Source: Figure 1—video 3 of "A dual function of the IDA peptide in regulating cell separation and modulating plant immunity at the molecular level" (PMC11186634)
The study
The authors apply the synthetic IDA peptide (mIDA), the bacterial peptide flg22 or control treatments to Arabidopsis thaliana seedlings and flowers, and examine calcium, reactive oxygen species and defence-related readouts.

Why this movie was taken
It is the control recording for the root calcium imaging. Extracellular ATP (1 mM final) was added as the last treatment to every root, to check that the sensor was active; the root had therefore already been treated, with 1 µM mIDA according to the related figure. The root is 10 days old, wild-type (Col-0) background, expressing R-GECO1, a cytosolic calcium sensor that is brighter when calcium rises. Single panel, confocal microscope, 20x objective, one frame every 5 s. Colours show fluorescence change relative to baseline (∆F/F), from dark blue (low) through cyan and yellow to red (high). The printed clock (hh:mm:ss) runs from 00:37:25 to 00:45:00; the figure gives a different ATP addition time (22 min), so the exact moment of addition on this clock is unsure. Scale not given.

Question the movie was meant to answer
Does cytosolic calcium in the root tip change when extracellular ATP is given, and if so where and when?

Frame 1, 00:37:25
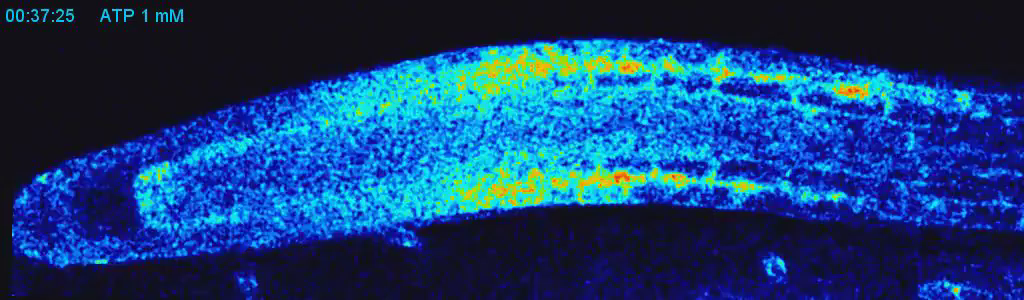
This is a growing Arabidopsis root tip, with the root cap at its end, then the small dividing cells of the meristem, then the transition and elongation zones, where cells lengthen and vacuoles come to fill them. Cells normally keep cytosolic calcium very low by pumping it out to the wall and into internal stores, so briefly opened channels can turn an outside stimulus into a calcium signal. Extracellular ATP, which leaks from damaged cells, is one such stimulus. In other work the receptor kinase P2K1 (DORN1) senses it and triggers calcium influx [PMC6943698], although part of the root response may not need this receptor [PMC10286661]. Here ATP tests whether this root, already exposed to mIDA, and its R-GECO1 sensor can still respond.

R-GECO1 signal is already uneven. It reads highest in two flanking bands of outer tissue, probably epidermis and cortex, around the transition to elongation, which continue shootward as narrow files. The meristem is intermediate, with a small rise just behind the cap, while the cap's centre and the older root read low. This root's earlier recording shows the same bands in plain medium before mIDA, so they are its resting pattern and not a leftover peptide response. A map of pure change from rest should be nearly flat at rest, so the bands probably reflect sensor and cytoplasm content at least as much as higher calcium. In the older cells, vacuoles probably confine the sensor to thin cytoplasm.

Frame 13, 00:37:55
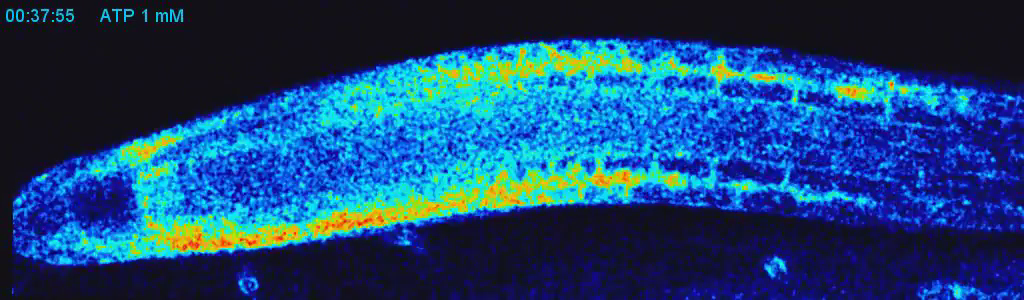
Outer cells of the root tip have begun a fast calcium response, most likely to the ATP. For the first 20 s R-GECO1 held its uneven pattern. Then, at 00:37:50, calcium rose in a thin surface layer on one flank beside the cap and young meristem, probably lateral root cap or epidermis. Five seconds later the rise had strengthened, reached deeper cells and extended shootward to the transition zone, while the opposite flank was just starting near the cap. The sides of the cap are joining and its centre rises only faintly; the inner meristem lags behind.

An outside-in order fits surface cells sensing ATP in their walls and opening plasma-membrane channels, probably through P2K1. Light-sheet imaging in other work also found lateral root cap cells responding to ATP first, then deeper tissue and the elongation zone [PMC3797704]. The lopsided start may mean ATP reached one side first. The shootward spread could be its diffusion, cell-to-cell relay, or both.

The bands around the transition to elongation were steady before this onset, as expected of a resting pattern rather than an early ATP response.

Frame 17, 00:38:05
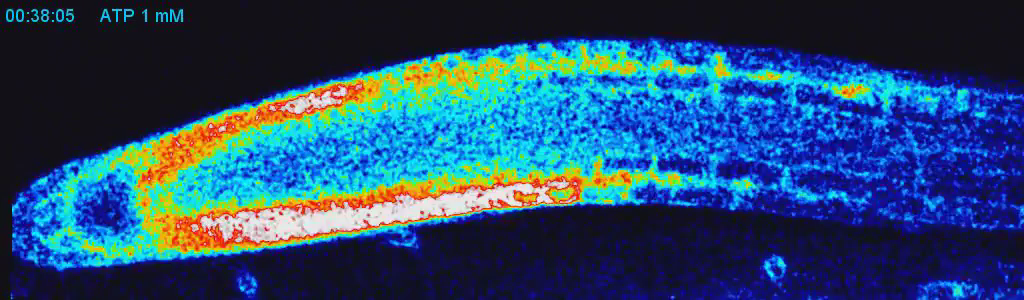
The outer tissues on both flanks of the meristem are now in a strong calcium rise, so the mIDA-exposed root remains responsive and the sensor works. On the leading flank, R-GECO1 climbs to the top of the scale within 10 s from behind the cap toward the transition zone, which suggests many channels opening together, with influx probably outrunning the pumps. Its shootward edge is abrupt and moves only a little in the last 5 s, while older cells beyond it stay near their earlier level. In this root's earlier recording, adding the mIDA solution raised the bands only slightly and for about 30 s before a slower peptide response, so handling alone is unlikely to explain a rise this large.

The opposite flank repeats the sequence 5–10 s later: a thin surface layer first, then deeper cells. A separate patch farther shootward appears there at 00:38:00 and becomes that flank's peak, so a single wave from the cap is not the whole story; cells probably also respond locally as ATP arrives.

Calcium also rises across the meristem–cap junction and around the whole cap periphery. The cap's centre rises too, but faintly, perhaps through weak sensing or little sensor, or partly as blurred light from the cap cells around it. The inner meristem still lags.

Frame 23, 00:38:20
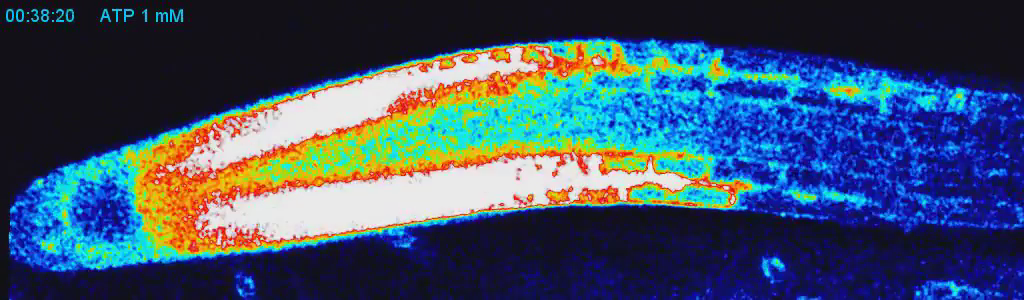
The calcium response is now recruiting elongating cells one at a time while spreading inward. On the leading flank, an elongated surface cell, probably epidermal, switches on around its whole rim at 00:38:15. Its rim brightens 5 s later, yet the next cell shootward stays low. Its inner neighbour, probably cortex, rises along its edges only at 00:38:20. A front that stops at an end wall suggests each cell responds as a unit, which would explain the abrupt edge seen earlier. ATP reaching a threshold cell by cell or a relay between neighbours would both fit. The bright rim around a dimmer interior supports thin cytoplasm around a large vacuole.

The opposite flank has caught up, its patches merging into one band that reaches the transition zone. R-GECO1 is off the display scale on both flanks, so further rises there would be hidden. Calcium now climbs in the inner meristem, 10–20 s later than in the outer tissue. The cap, which rose modestly around its periphery and faintly in its centre, peaks at about 00:38:10 and has begun to fall, so its response is small and brief. The older root does not yet join.

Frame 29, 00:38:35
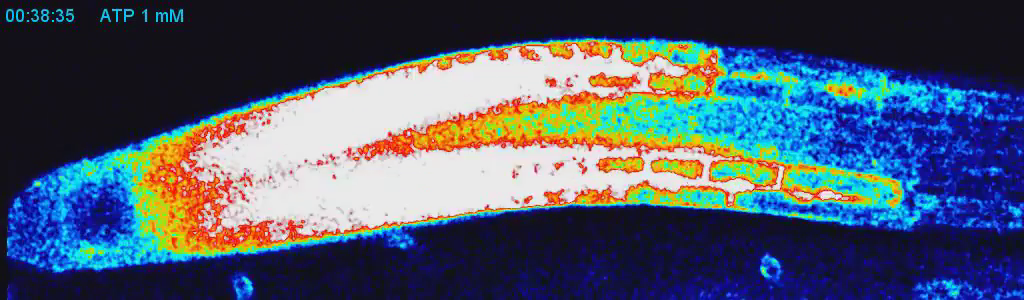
The calcium response is now stepping shootward through elongating cells, roughly one cell every 5 s in the inner file of the leading flank, probably cortex. One cell there is faintly outlined at 00:38:25 and strong by 00:38:30, just as the next, longer cell shows a weak rim that brightens to its far end by 00:38:35. In that longer cell, the rise begins in patches along its border with the surface file, perhaps where influx starts or cytoplasm is thickest.

The adjoining surface cell rises only weakly, so the outside-in order seen near the cap does not hold here. That favours relay along the inner file, perhaps through plasmodesmata, but higher sensitivity or easier detection there could also explain it. The opposite flank advances to an end wall and pauses.

In the meristem, the two responding flanks merge across the inner tissue behind the cap, and inner cells farther shootward rise more moderately. The cap is recovering first: its tip loses more than half of its modest rise by 00:38:30 and its centre about a third by 00:38:35, while the cap's sides stay raised.

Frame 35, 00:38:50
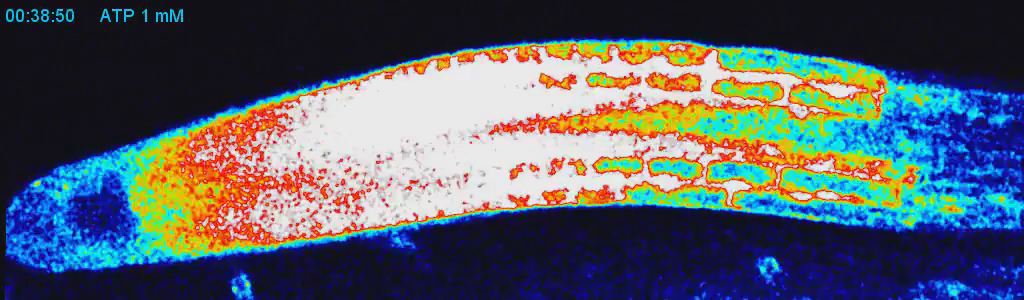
Calcium is now falling behind the cap while still rising farther shootward, so the response is becoming a travelling zone. Just behind the cap, R-GECO1 drops back into the display range, first on the leading flank from about 00:38:30 and then clearly on the opposite flank and in the inner tissue from about 00:38:40. This order follows the onset, roughly 40 s after the first rise on each flank, so each region may have its own timed recovery: influx channels close while pumps clear calcium to the wall and stores. Bleaching would not fit such a local, moving decline.

On the opposite flank, the pause at the end wall ends. Two long inner-file cells, probably cortex, strengthen around their rims by 00:38:45 and are strongly outlined by 00:38:50, with their surface neighbour weaker, repeating the leading flank's pattern. On the leading flank, the front now holds at an end wall with only weak patches beyond it. The long inner-file cell it last recruited peaks at about 00:38:45 and is already fading, while calcium rises in a deeper adjoining file, perhaps endodermis. The inner meristem also keeps rising shootward; the cap goes on recovering.

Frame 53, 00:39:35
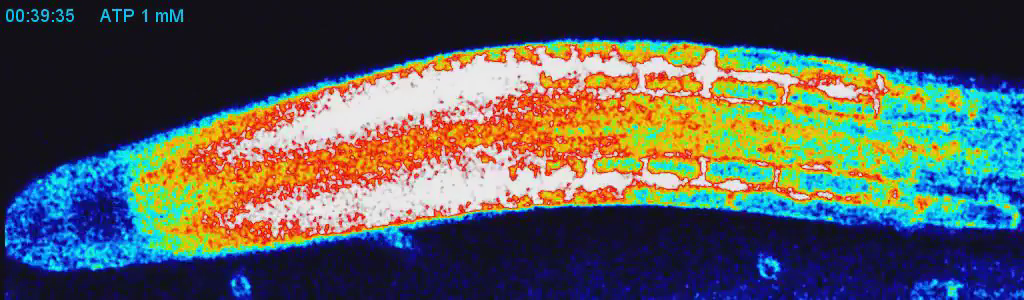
The calcium response now passes shootward as a short pulse through the root's inner tissue, while the outer tissues stay high. Its front covered about four root widths in 45 s, and each stretch of inner tissue stays off scale for only about 10–35 s. The inner meristem falls back into the display range from the cap side by 00:39:05, just as the inner tissue of the elongation zone, probably stele and its surrounding layers, rises to its peak. That tissue is itself declining by 00:39:20. A peak that moves on as cells behind it recover suggests relay, but delayed ATP arrival could look similar.

On the opposite flank, the long cells beyond the end wall light up to their far ends by 00:39:05, peak at about 00:39:10 and lose nearly half of their rise by 00:39:30. The older root shootward of them joins as well: its mean signal roughly triples on the display scale by about 00:39:10, though unevenly. On the leading flank, the inner-file cells that peaked at about 00:38:45 dip and then brighten again by 00:39:30, a first sign that cells can pulse more than once.

The flanking bands rose earlier yet mostly remain off scale, which weakens my idea that recovery simply follows onset. Outer cells may keep sensing ATP, clear calcium more slowly, or be returning from a hidden higher peak.

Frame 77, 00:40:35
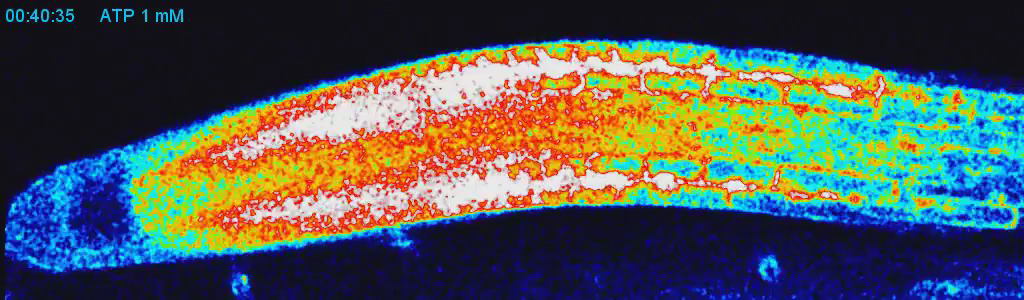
The young part of the root recovers slowly, but the older root now makes a second, weaker calcium rise. The long cells beyond the end wall on the opposite flank, which had half faded, brighten again and peak at about 00:40:05. The inner tissue of the elongation zone follows the same course at about 00:40:00, as do a patch of inner file farther shootward at 00:40:05 and the long inner-file cell on the leading flank at 00:39:50. Each second peak comes 45–65 s after the first and then fades. They appear almost together along the older root while the inner meristem just declines, so this is not another wave from the cap. In other work the sub-apical root gives a second calcium increase to ATP that is partly independent of the tip [PMC10286661]. Lingering ATP or cycles of release and clearance within these cells could drive it here.

The off-scale bands narrow and break up on both flanks, with their cap-side ends retreating about equally. Calcium took about 10 s to rise and takes minutes to fall, which fits a brief opening of channels followed by gradual clearance against some continuing influx. The bands still reach much closer to the cap than the resting pattern did, so part of them is response. The cap's centre is almost back to its low starting level.

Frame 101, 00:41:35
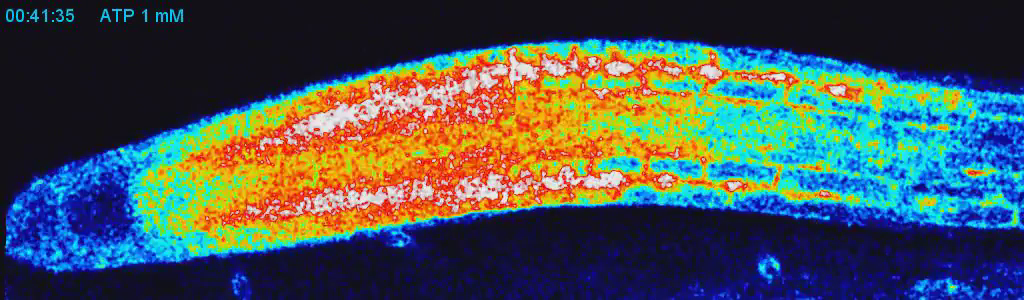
The root keeps clearing calcium slowly, while single cells in the older root go on pulsing. R-GECO1's off-scale bands thin and break into speckles on both flanks, most clearly toward their cap-side ends, and the cell rims farther shootward dim to isolated segments. The inner meristem changes little. Pumps probably now slightly outpace the remaining influx, but the bands are still falling, so their final level is not yet clear.

On the leading flank, the same long inner-file cell that peaked at about 00:38:45 and 00:39:50 brightens again along its inner edge and end at about 00:41:05, then fades within 20–30 s. The long cells beyond the end wall on the opposite flank peak a third time, weakly, at about 00:41:10. Farther shootward, the inner-file patch that flared at 00:39:10 and 00:40:05 builds again from 00:40:55, peaks near 00:41:25 and persists at 00:41:35. Repeats at the same sites about 55–80 s apart fit cells whose calcium oscillates, each with its own timing and little sign of recruiting neighbours. Other work describes non-synchronised single-cell calcium oscillations behind the averaged root response to ATP [PMC6943698]. For the short patch, cytoplasmic streaming could also contribute, since R-GECO1 reports intensity alone.

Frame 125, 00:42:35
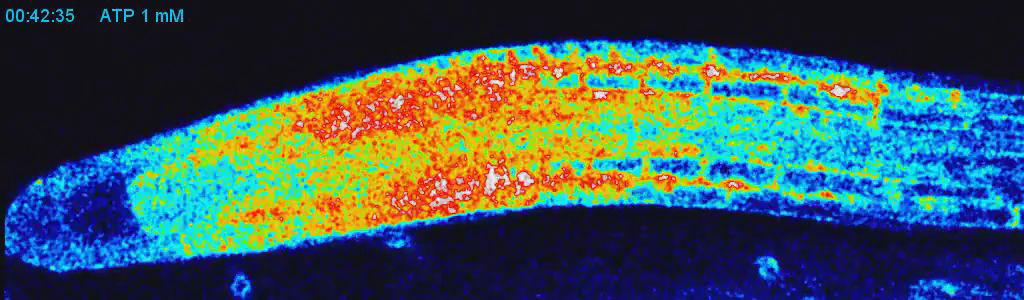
The root tip is still clearing the calcium left from the response, and the inner meristem has now joined the decline after holding nearly steady before. Young cells behind the cap drop from a high to an intermediate level, and inner tissue farther shootward dims too. By 00:42:35 the flanking bands are mostly back within R-GECO1's display range, with only speckles above it. The strongest signal retreats toward the transition zone, where it was highest before the response. Pumps there may clear calcium more slowly or face more resting influx, although an even decline on a graded pattern would retreat similarly.

In the older root, the patch still bright at 00:41:35 largely fades within 10 s. On the leading flank, the pulsing inner-file cell brightens a fourth time, more weakly, at about 00:42:05–00:42:15, clearest at its shootward end and inner edge. Near the opposite flank, a cross-boundary strengthens from about 00:41:45 and stays raised until about 00:42:20 before weakening. Neither visibly recruits neighbours. The shrinking, repeated pulses of one cell look like a damped oscillation rather than a renewed wave.

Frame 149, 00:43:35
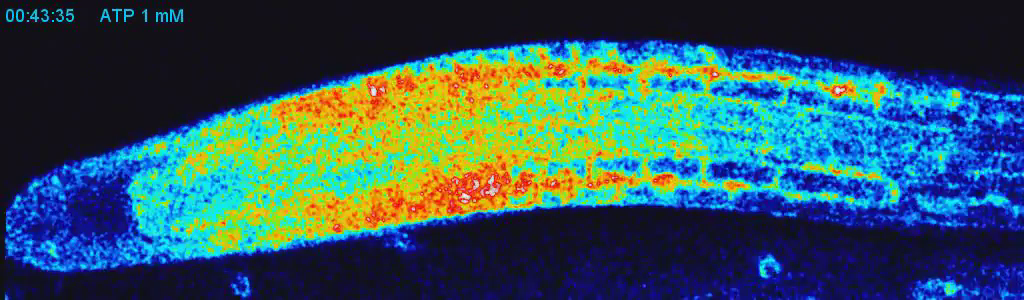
The root's overall calcium decline is now slowing toward a plateau. R-GECO1 dims in both flanking bands and the inner tissue until about 00:43:15, then changes little. The young meristem even looks slightly higher by 00:43:35, though barely beyond frame-to-frame noise. Clearance and resting influx are probably coming into balance, with the flanking bands still highest. The cap's centre is back near its starting level.

Individual older cells stay active. Far shootward, the same short stretch of inner file that flared earlier brightens from about 00:42:45, is strong until 00:43:15 and is gone by 00:43:35. On the leading flank, the pulsing long cell, probably cortex, becomes outlined along both sides and its shootward end by 00:43:25, and its inner edge brightens further by 00:43:35, while its neighbours stay low. This is its fifth rise, each 65–85 s after the last and smaller. A repeated brightening around most of one cell's rim fits oscillating calcium better than a moving clump of cytoplasm, although streaming could still explain the shorter patch. ATP-evoked oscillations lasting up to 5 min are known in root tips [PMC3797704]. Lingering ATP is a likely driver here, but the earlier mIDA or spontaneous activity could contribute.

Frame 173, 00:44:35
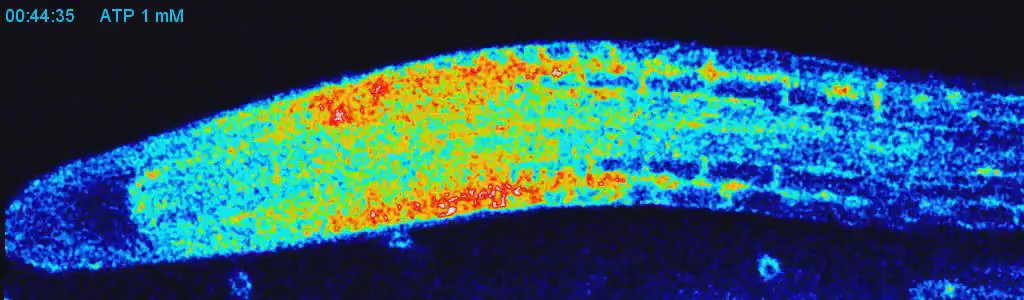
The root is settling near a steady calcium pattern, with a small further decline and no new wave. R-GECO1 dims mainly in the young meristem behind the cap, about equally toward both flanks, so the slight rise I noted there at 00:43:35 did not last. The bands around the transition zone change less and stay highest, with only speckles off scale. The resting pattern is not yet restored: both bands remain well above their starting level, most of all on their cap side, and the opposite flank's strongest signal lies closer to the cap than it did at rest. Recovery is therefore incomplete there, perhaps through lingering ATP signalling, slow clearance, or both. The outer cells of the older root, by contrast, are almost back to where they began.

On the leading flank, the pulsing long cell, probably cortex, loses most of its bright outline by 00:43:55. Its shootward end brightens briefly at 00:44:00–00:44:05, then fades, without visibly recruiting neighbours. Farther shootward, the repeatedly flaring stretch of an inner file brightens weakly from 00:44:15 to 00:44:35. Older cells thus remain locally active, although streaming could explain this short patch.

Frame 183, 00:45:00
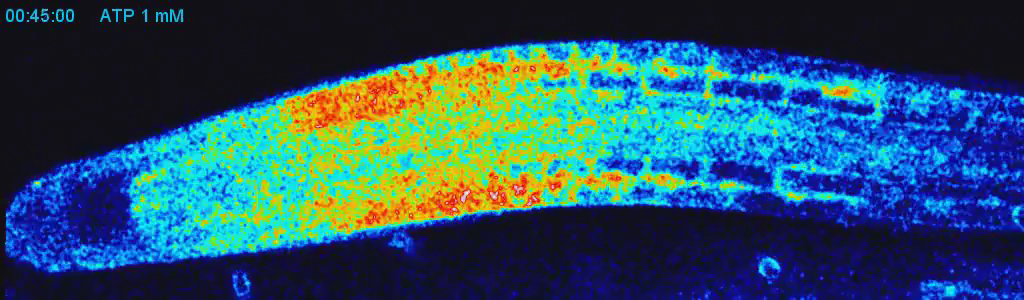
The root ends the recording near a plateau, with calcium still fluctuating locally and no second organ-wide wave. On the opposite flank, a stretch of the outer band toward the cap climbs slightly, continuing a slow rise from about 00:44:00, while its most cap-side part holds level. The leading band does not follow. Calcium there may be drifting, although a slight focus shift could contribute, so "near a steady pattern" was a little too strong.

Far shootward, the bright stretch of inner file fades within about 15 s. The long cell on the leading flank that pulsed five times remains faintly outlined but does not clearly rise again by 00:45:00, so its oscillation has probably died away.

Overall, this mIDA-exposed root answered the likely ATP stimulus with a fast, spreading rise, a second weaker rise in the older root and repeated pulses in single cells, then recovered over minutes. The meristem and flanking bands are still clearly above their starting level, while older outer cells are nearly back to theirs. The cap responded briefly and its centre only faintly, whether through weak sensing, poor ATP access or little sensor.

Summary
Root cells keep cytosolic calcium low by pumping it out, so an outside cue that opens channels produces a signal. In other work, extracellular ATP does this largely through the receptor P2K1 [PMC6943698]. At 00:37:25, R-GECO1 already read higher in outer tissue around the transition to elongation; this root's earlier recording shows the same bands before mIDA, so they are a resting pattern, probably partly sensor and cytoplasm content. At 00:37:50, calcium rose in surface cells beside the cap and young meristem on one flank; the other flank followed 5–10 s later. By 00:38:20 both flanks were off scale, and the response was spreading inward and shootward, partly cell by cell. The cap peaked modestly at about 00:38:10, and tissue behind it began recovering by 00:38:30–00:38:40 while more shootward cells still rose; inner elongation-zone tissue peaked at about 00:39:10. The older root rose a second time, more weakly, at about 00:40:00, and single cells there kept pulsing. The flanking bands declined over minutes, probably as pumps outpaced remaining influx. By 00:45:00 calcium was near a plateau, with meristem and bands still above their starting levels.

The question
Yes, cytosolic calcium rises strongly. The movie shows where and when clearly, but the cause only partly. The rise starts at 00:37:50 beside the cap and young meristem, fills both flanks by 00:38:20 (against 00:37:25), and reaches inner and older tissue by about 00:39:10. At 00:39:35 the cap side is recovering; frames at 00:42:35 and 00:45:00 show slow, incomplete recovery. The cap's centre rises only faintly and briefly. The sensor works in this mIDA-exposed root. ATP is the likely trigger: in the same root, adding the mIDA solution caused only a small bump lasting about 30 s and a slower, weaker peptide response. The ATP addition time is still unsure, no mock addition is shown, and off-scale signal hides the true peak.

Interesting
1. Calcium advances through elongating inner files, pausing at end walls, sometimes ahead of surface neighbours (00:38:20–00:39:05). This could be relay through plasmodesmata, or cells reaching an ATP threshold separately. The stepping is clear, relay only moderately likely. Test with local ATP delivery, a diffusion tracer and induced callose closure.

2. The older root rises again 45–65 s after its first peak, almost together along its length, while the inner meristem keeps falling. A partly independent sub-apical response, as reported elsewhere [PMC10286661], or cycles of release and clearance could explain it. The second rise is clear, its cause is not. Test by applying ATP to the tip alone and by washing ATP out after the first peak.

3. One long inner-file cell on the leading flank pulses five times (about 00:38:45, 00:39:50, 00:41:05, 00:42:10 and 00:43:35), shrinking each time, and a patch farther shootward repeats too. These fit damped single-cell oscillations, as described after ATP [PMC6943698]. I am fairly confident for the whole cell, less for the patch, where streaming could contribute. Test with a calcium-insensitive cytosolic marker, mIDA-free roots and *p2k1* mutants.

